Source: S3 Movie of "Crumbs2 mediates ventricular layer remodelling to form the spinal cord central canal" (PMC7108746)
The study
The authors use mouse and chick embryos to examine dorsal collapse, the developmental process in which the spinal cord lumen shortens from its dorsal side. They study the ventricular layer cells lining the lumen and the radial glia at the dorsal midline.

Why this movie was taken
In mouse slices, crowding of labelled cells and movement in and out of focus made individual behaviour hard to resolve, so fewer cells were labelled in chick. Dorsal cells of E7 chick spinal cord were electroporated with membrane-GFP (green, outlines the cells); the cord was cut into 300 µm slices, cultured for 24 h, then filmed on a widefield system with a 40x objective. No treatment is applied. Single panel, dorsal up. The paper identifies a dorsal midline radial glial cell and dorsal ventricular layer cells in this recording, but nothing is labelled in the frames. No clock or scale bar is printed; the related figure shows stills over about 23 h. The frame interval is not given.

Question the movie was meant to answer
How do the shapes, positions and contacts of individual labelled dorsal cells change, if at all, over time during dorsal collapse?

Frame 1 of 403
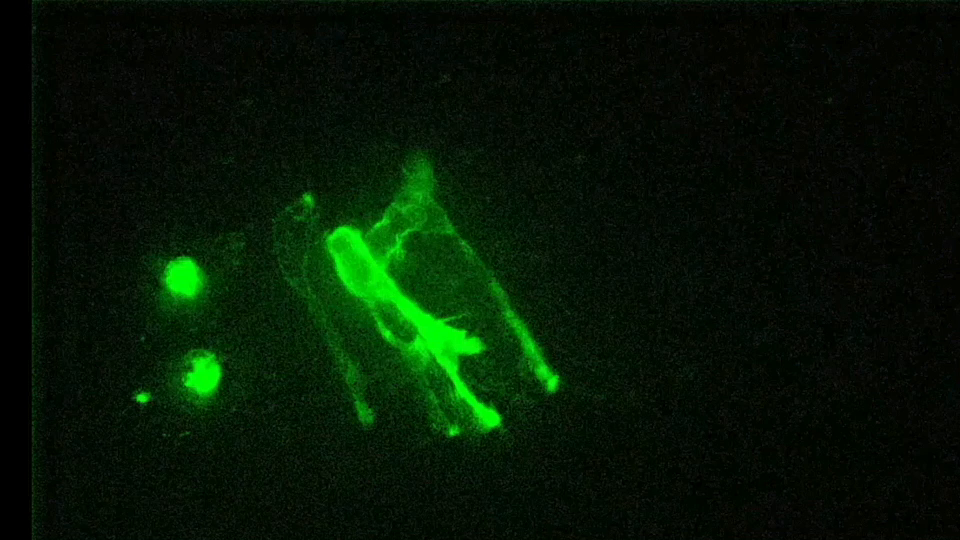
The lining of the dorsal spinal cord starts out as a pseudostratified neuroepithelium, and in mouse this arrangement breaks down locally just as dorsal collapse begins (PMC6956438); how far that has gone in this chick slice is unknown. Ventricular layer cells span inward to the lumen, where each normally anchors a narrow apical endfoot to its neighbours through adherens junctions. Radial glia at the dorsal midline keep long processes running between the lumen and the pial surface. During dorsal collapse the lumen shortens from its dorsal side, so these cells must change shape, rearrange or leave the lumen lining. Sparse membrane-GFP lets individual cells be followed, although their unlabelled neighbours and the lumen itself stay invisible.

At the start, the labelled cells are still elongated and polarised. Several send slender, nearly parallel processes in the same ventral direction, each tipped by a bright swelling that is probably an apical endfoot at the lumen. The brightest cell has a broad soma dorsally and a thick process, with side protrusions partway along it that may belong to an overlapping cell. Fainter cells show membrane outlines around wide, dark cell bodies, which suggests that their nuclei lie away from the endfeet. Two compact, rounded bodies sit apart without processes and may be dying or detached cells. One frame cannot show which cell is the midline glia, nor whether any endfoot is already detaching.

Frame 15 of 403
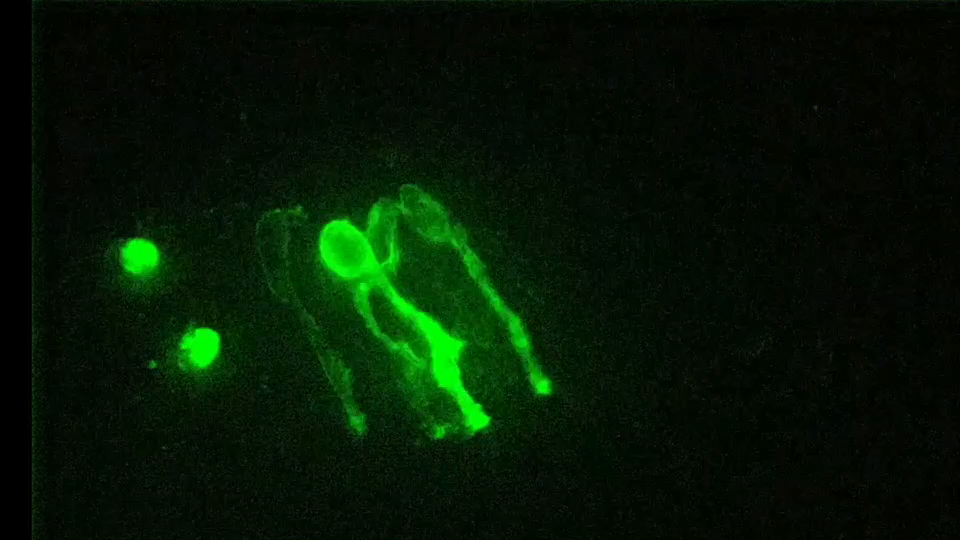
The labelled cells are remodelling their somata and processes while their ventral tips hold position, as expected if the endfeet are still held by adherens junctions at the lumen. The brightest cell changes most. Its soma stays elongated for most of the interval and then rounds up above a narrower neck at the end, while its side protrusion sharpens into a spike, broadens, then draws back into a swelling on the process. That sequence makes the protrusion more likely to be this cell's own, probably driven by actin assembly and then retraction.

The neighbouring cell now shows a compact oval soma above a more beaded process. Its faint dorsal extension is no longer clear, but it blurred and reappeared along the way, so focus could explain the loss. Rounding this far from the lumen argues against ordinary mitosis, which in this epithelium normally occurs apically; nuclear movement or cortical contraction is more likely. Both process-free round bodies drift while the endfeet do not, which is consistent with poor attachment. No endfoot has visibly detached.

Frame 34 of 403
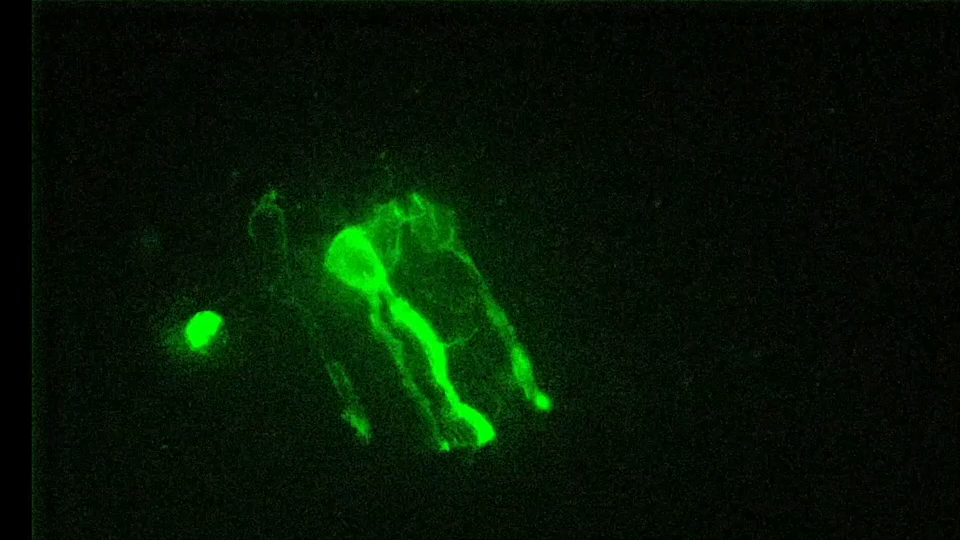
The brightest cell is probing its surroundings from the side while its ventral endfoot stays in line with its neighbours' endfeet. It repeatedly extends and broadens a protrusion from mid-process, which reaches close to the adjacent labelled process before thinning to a fine remnant. Such cycling suggests actin-driven exploration, though contact is not resolved. The mid-process swelling flattens as the endfoot broadens, so cytoplasm and membrane have probably shifted ventrally; a bulge on the neighbour's process also moves toward its tip.

The slender process beside the bright one can now be followed to its own tip, making a second cell or a branch possible. The bright soma elongates again and then becomes a teardrop, so its shape fluctuates rather than rounding for good. All endfeet shift slightly together, more like slice drift than detachment. The outlying faint cell begins to push small side projections from its ventral tip. Chick neuroepithelial endfeet are known to send out dynamic, actin-dependent lateral protrusions (PMC8995095).

One isolated round body fades away while staying compact, suggesting death with loss of GFP, although focus could contribute. The other shows shifting clear pockets, consistent with degeneration.

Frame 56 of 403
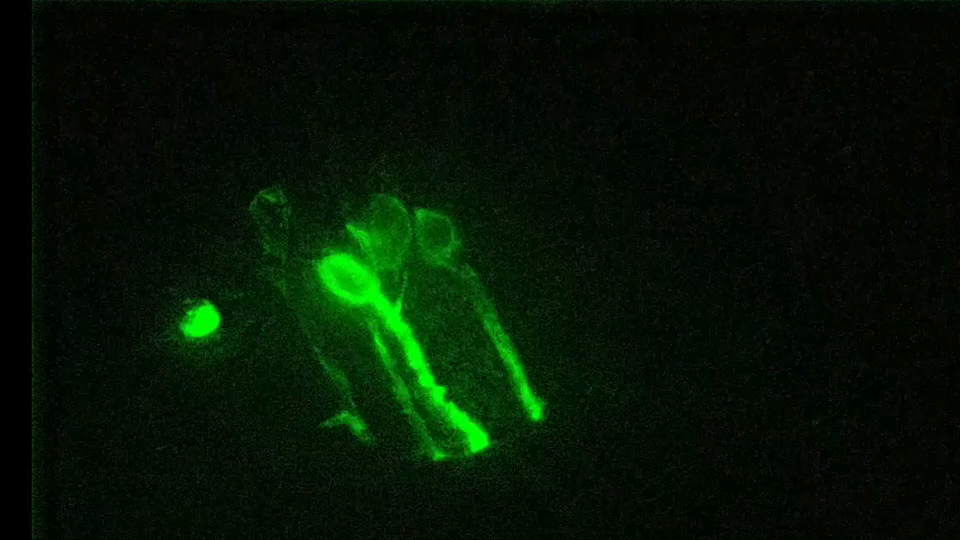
The labelled cells keep their ventral ends anchored while remodelling their dorsal ends. The brightest cell withdraws its side protrusion early, briefly draws its dorsal soma to a point, then rounds into an oval with a dimmer centre that is probably the nucleus. Its process becomes straighter and finely knobbly. The soma ends only slightly nearer the endfoot once shared slice drift is allowed for, so cortical contraction explains this better than a long nuclear migration.

Behind it, a fainter soma ruffles along its dorsal edge, probably by actin protrusion, then appears broad and rounded with a ventral taper that meets the bright process. That taper could cross beneath and continue as the slender process, which favours a second cell over a branch.

The outlying faint cell repeatedly extends and withdraws a side arm at its ventral tip, so its endfoot edge is active. A faint line joins the slender and bright tips, possibly apical membrane along the lumen. No endfoot visibly retracts.

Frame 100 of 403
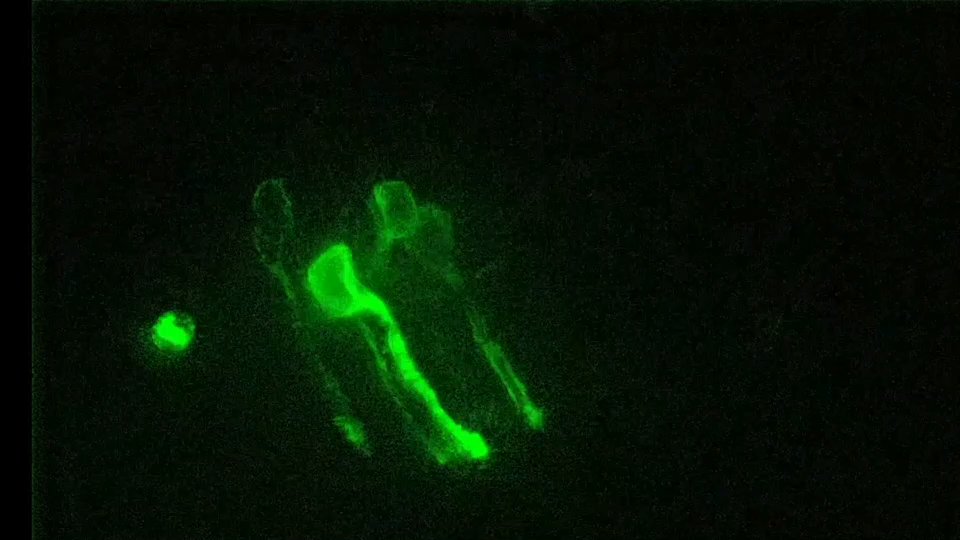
The cells keep remodelling their dorsal ends while their ventral endfeet hold position, so whatever is moving the somata has not yet freed them from the lumen. The brightest cell's oval soma widens and ruffles along its dorsal edge, then pushes out a blunt dorsal point that broadens into a wedge. The soma also shifts sideways, off the axis of its process, leaving a bent neck. Nearby cells do not share that shift, so slice drift cannot explain it; cortical actomyosin activity or pressure from unlabelled neighbours probably does.

The soma behind it narrows, ruffles and becomes compact slightly farther dorsally, with a short ventral stalk. Its link to the slender process is no longer resolved, so that pairing remains tentative.

The outlying faint cell withdraws its endfoot side arm, leaving a compact tip that stays in place. The cell beyond the bright process dims at its soma, perhaps through focus. The isolated round body gains a large clear pocket, strengthening the case for degeneration.

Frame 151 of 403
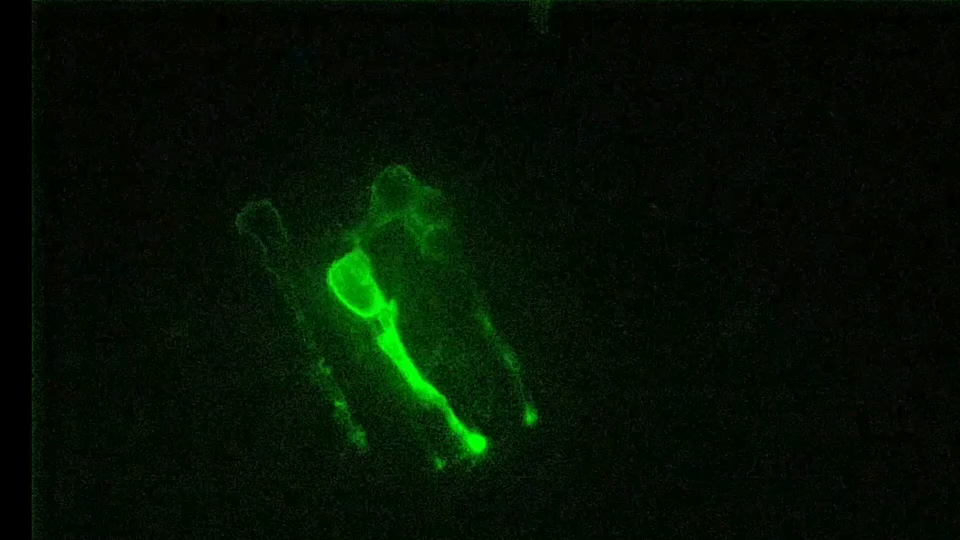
The endfeet still hold position while the cells reshape dorsal to them, so dorsal remodelling continues without visible detachment. The brightest cell rounds its soma into a thin-rimmed ball, probably with the nucleus filling the dim centre, and briefly sends fine spikes from its process. It then lengthens back into an oval in line with the process. The bent neck straightens into a narrow, pale link above a thickened shaft, suggesting cortical tension and ventral redistribution of cytoplasm. Its endfoot draws in to a compact knob, which could be early apical narrowing but is not release.

The soma behind extends a tapering ventral stalk to the bright soma. This revives the idea that it passes beneath to the slender process, though contact between the cells is also possible. The slender process fades except at its tip, and the far process becomes thin and beaded; bleaching or focus may contribute.

The isolated round body shrinks, then disappears, consistent with death, although loss of focus remains possible.

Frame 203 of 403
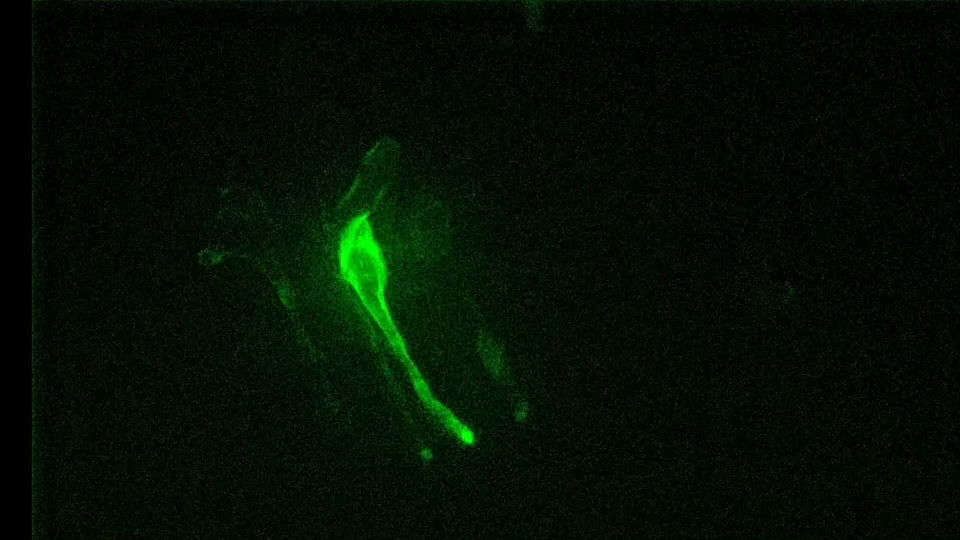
The brightest cell reorganises sharply at its dorsal end while its endfoot stays anchored, most simply by passing its nucleus from a side lobe into its process. First the rounded soma sits atop the shaft, and the shaft pushes out a short dorsal protrusion of its own. The lobe then shrinks and dims as the shaft beside it swells into a dim-centred body, until only one such body remains. It forms a spindle with a dorsal knot and fine extensions, then a pointed teardrop. A nucleus squeezing through the narrow neck would do this and fits a single cell, but no nuclear marker reports it. Nested outlines and a faint strand running beside the shaft to the slender tip also leave an overlapping second cell possible.

The rear soma ruffles and elongates dorsally. The outlying faint cell extends a bulb-tipped arm that, by the end, lies beside the ventral end of its soma and bends into its ventral process. Its endfoot dims until it is unresolved; focus or bleaching prevents calling this detachment. The other three tips shift together slightly, consistent with drift, and the far process shows a late diffuse swelling above its tip.

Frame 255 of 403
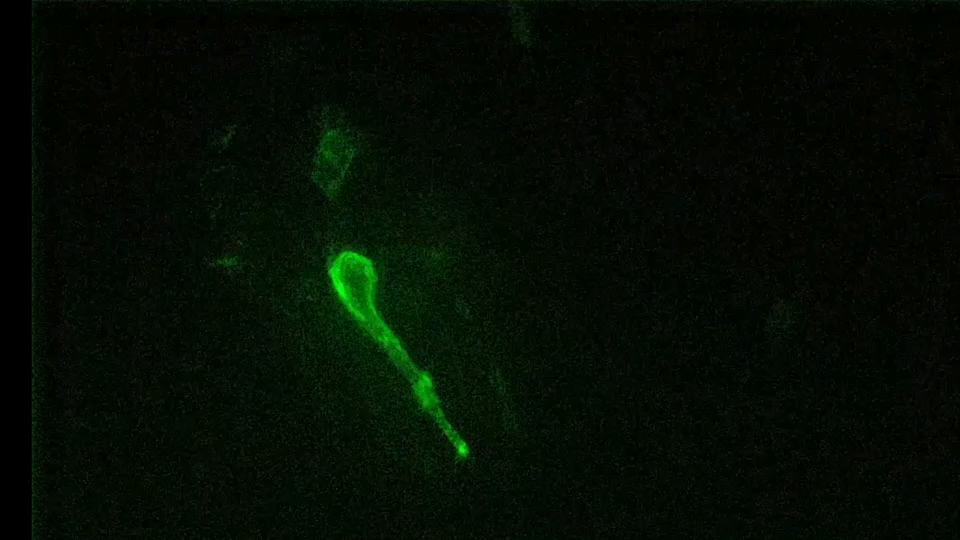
The slender process now appears to let go of the lumen, the first likely apical detachment in this recording. Its tip leaves the endfoot row and withdraws dorsally in steps, while the bright cell's endfoot beside it stays put, so slice drift cannot explain it. A fine strand with a bright tip briefly reaches the old endfoot line again partway through, which could be a retraction fibre or a short-lived regrowth. Focus loss along an oblique process remains possible.

As the tip withdraws, the rear soma separates from the bright soma, sends a long, thin process dorsally, then becomes compact and moves farther that way. This strengthens the pairing I doubted: probably one ventricular layer cell losing its junctions and delaminating, with actomyosin contraction pulling in its apical process.

The outlying cell seems to disconnect in another way. At first its soma bends into its ventral process; then the soma's ventral edge flattens into a bright bar, and only a thin, beaded strand is left along the old course of the process. The process has either thinned to a tether or broken.

The bright cell stays anchored. It briefly stretches dorsally, then draws its dorsal knot into a rounded soma that settles ventrally. A swelling travels down its process, probably carrying membrane and cytoplasm, leaving a narrow, beaded end. The far process fades without a traceable retraction.

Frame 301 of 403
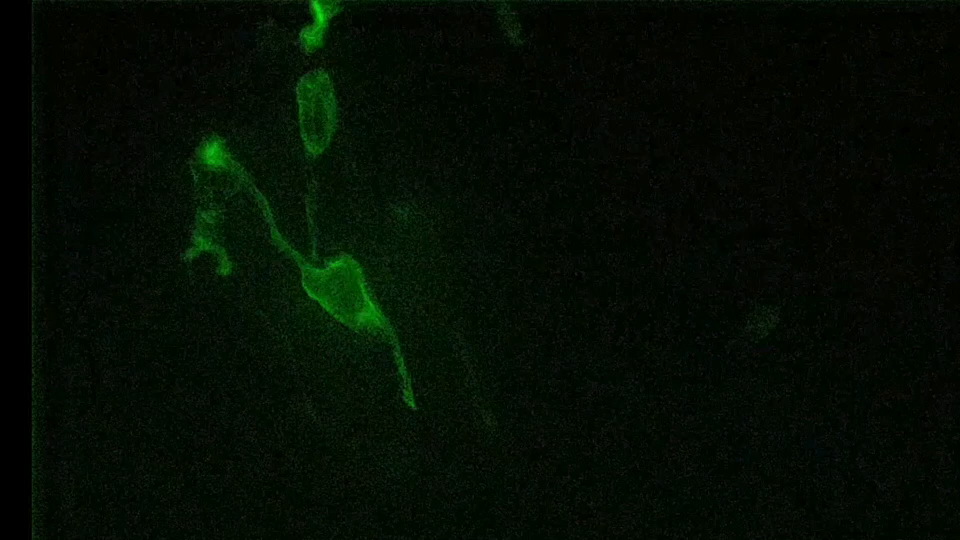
The brightest cell now appears to let go of the lumen and repolarise. Its endfoot loses its bright knob and withdraws dorsally in a sustained retreat while the soma broadens nearly in place; the far process keeps roughly its position, so drift is unlikely. Junction loss followed by actomyosin contraction would explain this, though tilt out of focus could contribute.

Before that retreat is clear, a broad-tipped process appears beside its soma. The process first points ventrally, then swings sideways and finally dorsally, lengthening behind a growth-cone-like tip, probably driven by actin with microtubules supporting the shaft. The tip reaches the outlying faint cell, but true contact is unresolved.

The rear cell moves farther dorsally behind a changing leading process, trailing a thin strand to the bright soma. This supports delamination and directed migration, but the strand could overlap that soma rather than adhere to it.

The outlying cell regains its outline and a forked, ruffling ventral edge, so focus probably explains the earlier fading of its soma. It does not regain its ventral process: only faint, beaded fragments mark where that process ran, with no resolved link to the soma.

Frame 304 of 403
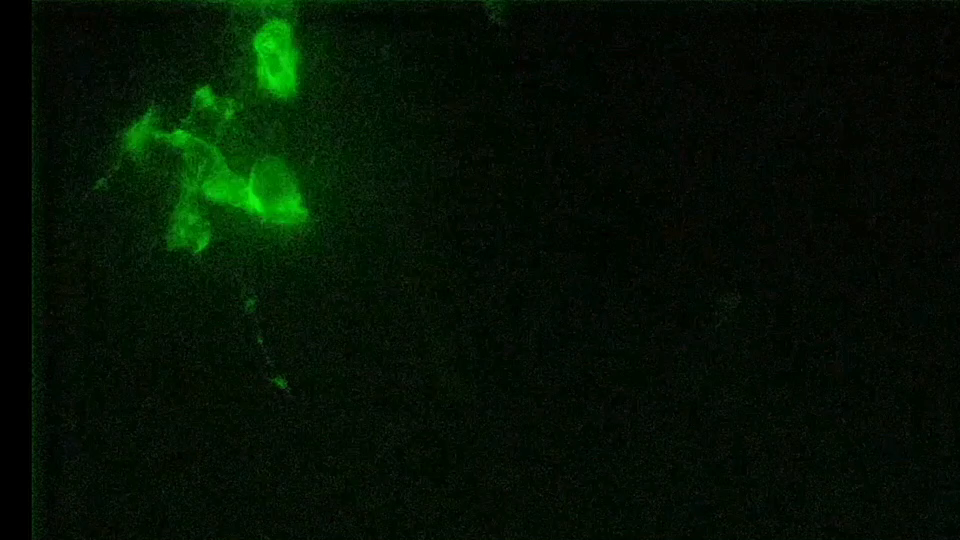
The cells do not change through frames 302 and 303, which repeat frame 301; all the difference arrives in the single frame 304. Every labelled cell, the brightness and the position in the field change at once with no intermediate shapes. Cells do not remodel that way, so frame 304 probably comes from another time or focal plane and cannot be read as what these cells did next.

Taken as an isolated state, the largest cell is probably the former brightest cell without its thick ventral process. A dim-centred, rounded lobe, probably holding the nucleus, sits on a bright base, as expected of a cell that has left the lumen lining, although this frame cannot say when. A beaded strand lies ventrally. Once the shift of the whole field is allowed for, its lower bead sits where the remnant of the outlying cell's process lay, so it more likely belongs to that cell than to the bright one. Newborn neurons elsewhere in chick spinal cord shed only their apical tip (PMC5653239), so a strand this long would be more than ordinary abscission.

The arm toward the outlying cell is broader and branched, ending in a frayed, growth-cone-like fan. The outlying cell overlaps it, so adhesion remains unproven, and the rear cell's trailing strand is not resolved.

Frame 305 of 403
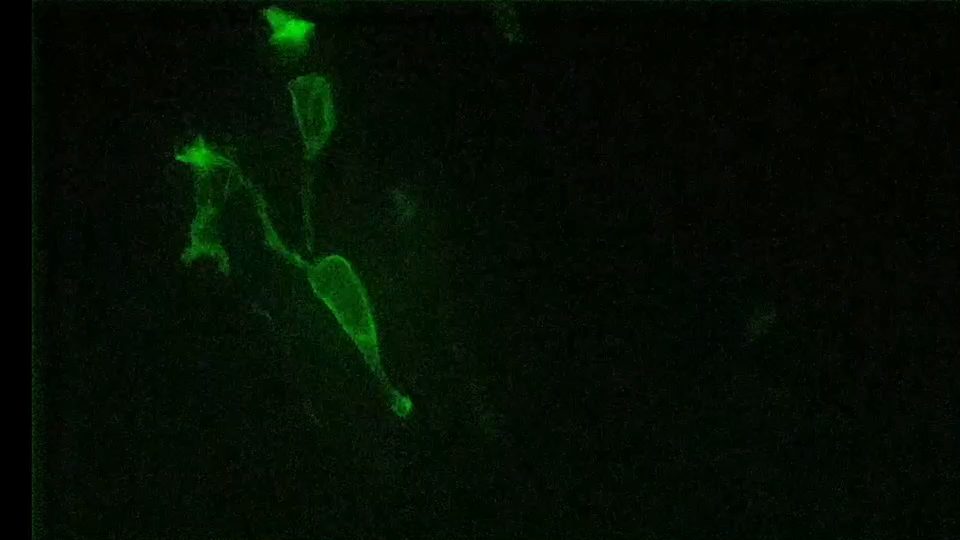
The bright cell is again an elongated, polarised cell. Its teardrop soma tapers into a bulb-tipped ventral process, while a slender dorsal arm ends in a star-shaped fan over the outlying cell. Regrowing that process and moving the soma so far ventrally in one frame is implausible, and the forked outlying cell and the rear cell's thin trailing strand also continue directly from frame 301. Frame 304 alone is therefore probably out of time order, and the cells themselves have changed only modestly: the bright soma has narrowed and its ventral tip has gained a bulb.

The faint ventral strand persists separately from the bright cell's process, on the old course of the outlying cell's process. It is probably what remains of that process. The bright cell's bulb may be its withdrawing former endfoot, but its full release remains unproven.

The rear cell's strand ends near the bright soma, where adhesion and overlap look alike. The bright angular body dorsal to that cell is probably its leading tip, which was continuous with it shortly before, though no connection is resolved now.

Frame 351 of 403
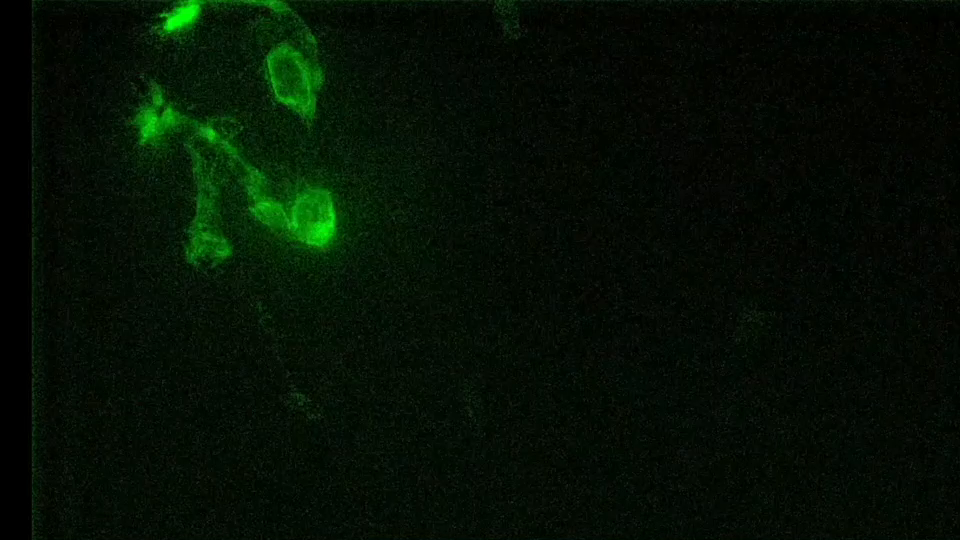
The bright cell now withdraws its entire ventral process and moves dorsally, behaving like a cell that has left the lumen lining. The bulb narrows, the process shortens steadily to a stub, and the soma rounds up as it travels by more than its own width, while distant blurred cells barely move. The soma's ventral rim brightens and a swelling forms at the base of the dorsal process. In migrating neurons elsewhere, a similar swelling precedes translocation of the soma, and in interneurons actomyosin contracts behind the nucleus (PMC7490296), so rear contraction may be pushing the nucleus forward. Mitotic rounding is possible, but no division is seen.

This final state begins to resemble the isolated frame 304, supporting that frame being out of time order. The faint ventral strand stays put, off the retraction path and in line with the outlying cell's ventral edge, so it is not left by the bright cell.

The rear cell loses its trailing strand, ending any visible link with the bright soma. An arched process now runs from beside its soma to the angular body, probably its leading tip.

The outlying cell's ventral edge alternates between open fork and closed cup, consistent with ruffling.

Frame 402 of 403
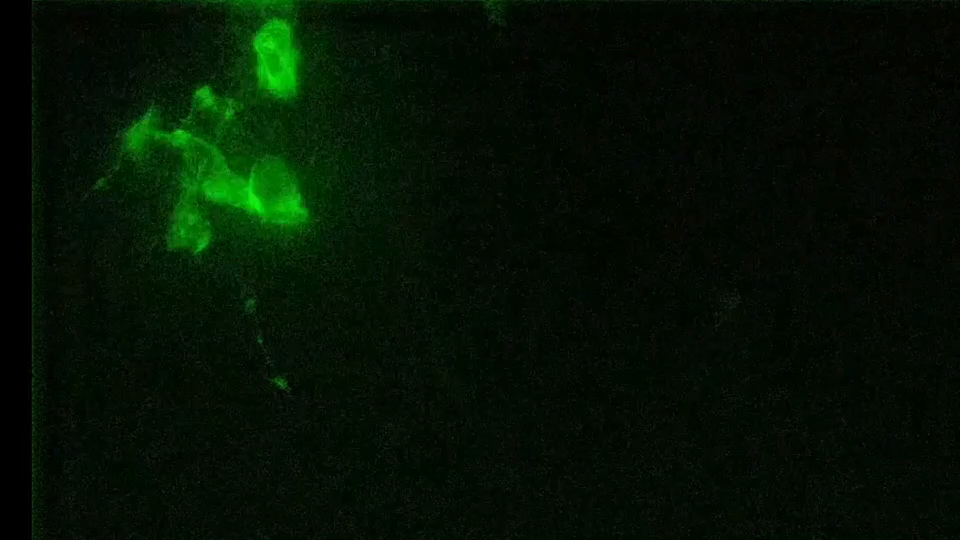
The detached bright cell is now exploring more than migrating. Its leading process sweeps past the outlying cell, bends ventrally and lengthens greatly behind a broad growth-cone-like tip, then thins and withdraws, leaving a short, frayed end with a fine trailing remnant. Actin-driven extension followed by weak adhesion and contraction probably explains this. Because the tip passes the outlying cell, that cell is unlikely to be its fixed target.

The soma advances only about half its own width once shared slice drift is removed, and its bright base lags behind. The swelling ahead of it thickens as the process retracts, so membrane and cytoplasm probably flow back, with no clear division. The final image is nearly identical to frame 304, down to the background, so that frame is a misplaced copy of this late state.

A looped protrusion grows dorsally where the two cells cross; either could own it. The rear cell withdraws its ventral tail and becomes compact, but its displacement mostly follows drift. The ventral strand, now clearly beaded, drifts with the surrounding tissue and shows no resolved link to a soma, as expected of a remnant or very thin tether of the outlying cell's old process.

